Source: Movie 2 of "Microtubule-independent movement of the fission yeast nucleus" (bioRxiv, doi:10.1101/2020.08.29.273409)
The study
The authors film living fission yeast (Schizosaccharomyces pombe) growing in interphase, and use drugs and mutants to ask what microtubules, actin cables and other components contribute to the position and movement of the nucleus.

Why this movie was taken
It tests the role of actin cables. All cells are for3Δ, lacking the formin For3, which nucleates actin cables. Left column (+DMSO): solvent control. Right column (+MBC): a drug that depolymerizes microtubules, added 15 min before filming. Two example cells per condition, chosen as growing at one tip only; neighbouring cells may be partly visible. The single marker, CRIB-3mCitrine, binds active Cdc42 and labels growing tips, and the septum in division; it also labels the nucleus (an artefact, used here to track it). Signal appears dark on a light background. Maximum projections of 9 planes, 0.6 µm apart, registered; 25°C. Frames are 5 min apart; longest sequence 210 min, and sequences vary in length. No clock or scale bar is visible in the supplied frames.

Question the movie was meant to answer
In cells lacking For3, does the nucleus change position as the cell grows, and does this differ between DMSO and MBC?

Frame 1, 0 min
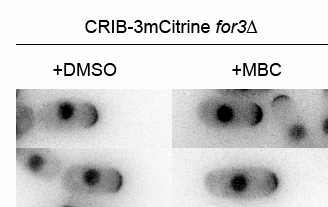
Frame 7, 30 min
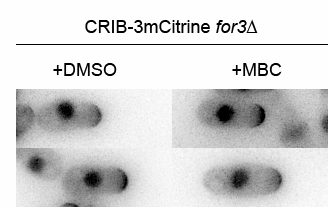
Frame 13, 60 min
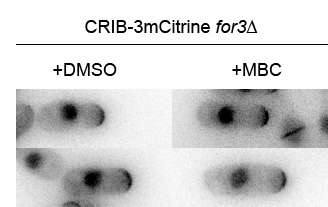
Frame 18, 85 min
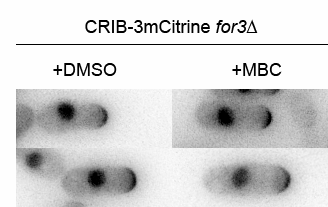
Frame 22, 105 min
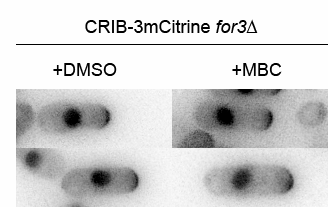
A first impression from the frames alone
DMSO nuclei hold still for the first 70-85 min of growth, then catch up in steps that are largely kept. Seen in the frames: the lower DMSO nucleus shows almost no net advance until 70 min and the upper one almost none until 85 min, apart from excursions that reverse. Both tips extend by more than half a nuclear diameter in that time. By the end of this hold, each nucleus lies about a third of a diameter behind mid-cell. The lower nucleus then steps forward at 70-75 min and again at 95-105 min. The upper one steps at 85-90 min and at 140-145 min. After each step the nucleus wobbles around a new mean position. During the hold, DMSO and MBC nuclei are almost indistinguishable in net advance, so most of the difference between conditions arises later. The whole-movie ratio of about half tip speed hides this. Inference: microtubule centring in for3-deleted cells may tolerate an offset and act only once the offset or the cell length exceeds some limit. For example, pushing from the short side may become effective only when the two sides differ enough. Alternatives are recovery from handling or DMSO, a cell-cycle-dependent change in microtubule bundles, or chance in two cells.

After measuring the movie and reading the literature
Early nuclear pause, most likely noisy gradual centring
In one of two fission yeast cells lacking the actin-cable protein For3, the nucleus made almost no headway for 85 minutes of growth (the other only drifted forward and back), but three of four cells with For3 paused too, and two cells cannot tell a threshold from ordinary noisy centring.

As a fission yeast cell grows at one end, its middle moves and microtubules are expected to bring the nucleus along. The claim was that in two for3-deleted control cells the nucleus waits 70-85 minutes, then catches up in steps, hinting that centring acts only beyond a threshold.

What speaks against this comes first. The wait is robust in one of the two cells. The upper nucleus shows almost no slope for any end point between 50 and 90 min; the lower one drifts forward, returns, and looks still only if judged at about 70 min. The steps are no larger than some reversals: jumps of 0.38-0.64 µm beside reversals of 0.41-0.52 µm. With a free split point neither cell departs significantly from steady drift plus wobble (p 0.095 and 0.305).

The net numbers do match the first reader. The upper nucleus gained 0.10 µm by 85 min while its tip gained 1.10; the lower gained 0.08 µm by 70 min against 1.40; MBC nuclei gained 0.07 and 0.10 µm by 70 min. Lag rose to 0.76 and 0.65 µm and then fell to 0.45 and 0.55 µm. Registration does not explain the lower cell's step. Control nuclei wobble two to four times more than MBC nuclei.

Loss of For3 is not needed. Three of four control cells with For3 hold for 55-90 min from the start, against one of two for3-deleted and none of two for3-I930A cells.

Is there a threshold? Across control cells, nuclei further behind tend to move faster later (positive slope in 10 of 11), and linear feedback beats constant drift. But in the two for3-deleted cells alone speed looks flat and then higher, linear feedback from other cells rarely starts so slowly (0.4% and 2.9%), and starting lag does not predict early speed. Linear and threshold models tie there, and simulation shows that the comparison would recognise a true threshold in only 18% of cases. The question is open, not answered in the negative.

The source plots these tracks but reduces each cell to an end-to-end velocity. It reports homeostatic centring in wild type, off-centre nuclei, extra wobble and unchanged bundle number in for3-deleted cells. PMC8015250 is the nearest paper. What is left as new is a two-cell time course of lag. Noisy, gradual centring is my best reading; its cause was not imaged.

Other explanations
1. Threshold or dead zone, about 15%. FOR: flat-then-higher speed in the for3-deleted cells; best fitted tolerance there 0.35 µm. AGAINST: observed AIC gain only about 0.1-0.2, in a test with little power; tolerance 0.08 µm in the 9 other DMSO cells; mutant-only quintiles come from 2 cells with overlapping windows.
2. Recovery from mounting or DMSO, or a slow early cell-cycle phase, about 15%. FOR: 4 of 11 DMSO cells hold for 55 min or more from the start, 3 of them with For3; one for3-3GFP tip is slow early (12.2 then 24.7 nm/min). AGAINST: hold lengths range from 0 to 90 min; for3-deleted tips were not slow early. Not testable without mounting times and cell-cycle markers.
3. Chance in a constant-drift nucleus, about 10%. FOR: free-split p 0.095 and 0.305. AGAINST: over 11 cells linear feedback fits better than drift.
4. Nucleus held at the side wall, D1 only, below 5%. FOR: lateral until about 100 min. AGAINST: first forward step precedes the sideways move.
5. Registration or tracking artefact, below 5%. AGAINST: stable back end in D2; D1's neighbour region jitters up to about 1 px against a 5.3 px step.

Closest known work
Nearest: PMC8015250 (opened by passages), the published version of the source. Same: position-dependent velocity in control cells, homeostatic microtubule centring. Differs: one net velocity per cell, regression for wild type only, no time course of lag. What is left as new: the within-movie time course of lag, in two for3-deleted cells.
PMC10173738 (opened by passages): noisy microtubule centring before mitosis; wild-type fluctuation about 3-fold that in MBC. Same: noisy, off-centre positioning. Differs: no for3 mutant and no growth-driven lag in the passages read.
Tran et al. 2001: known only through the source's citation; an id I guessed for it did not open.
PMC7814194, PMC6216294: search results only, not opened; mitotic displacement and microtubule length control.

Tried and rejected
Hold specific to loss of For3: rejected, seen in 3 of 4 cells with For3. Registration jump at D2's step: rejected. Hold set by starting close to mid-cell: no correlation. Staircase distinct from wobble: not shown. Dead zone: not decided, since the test detects a true one in 18% of simulations. My own earlier wording that there is 'no flat zone' is withdrawn for the for3-deleted cells, as is treating D2's hold as equal to D1's. Not possible here: labelled tubulin, more cells, faster frames. scs D1 was excluded for failed end tracking; I930A M2 lag was not used.

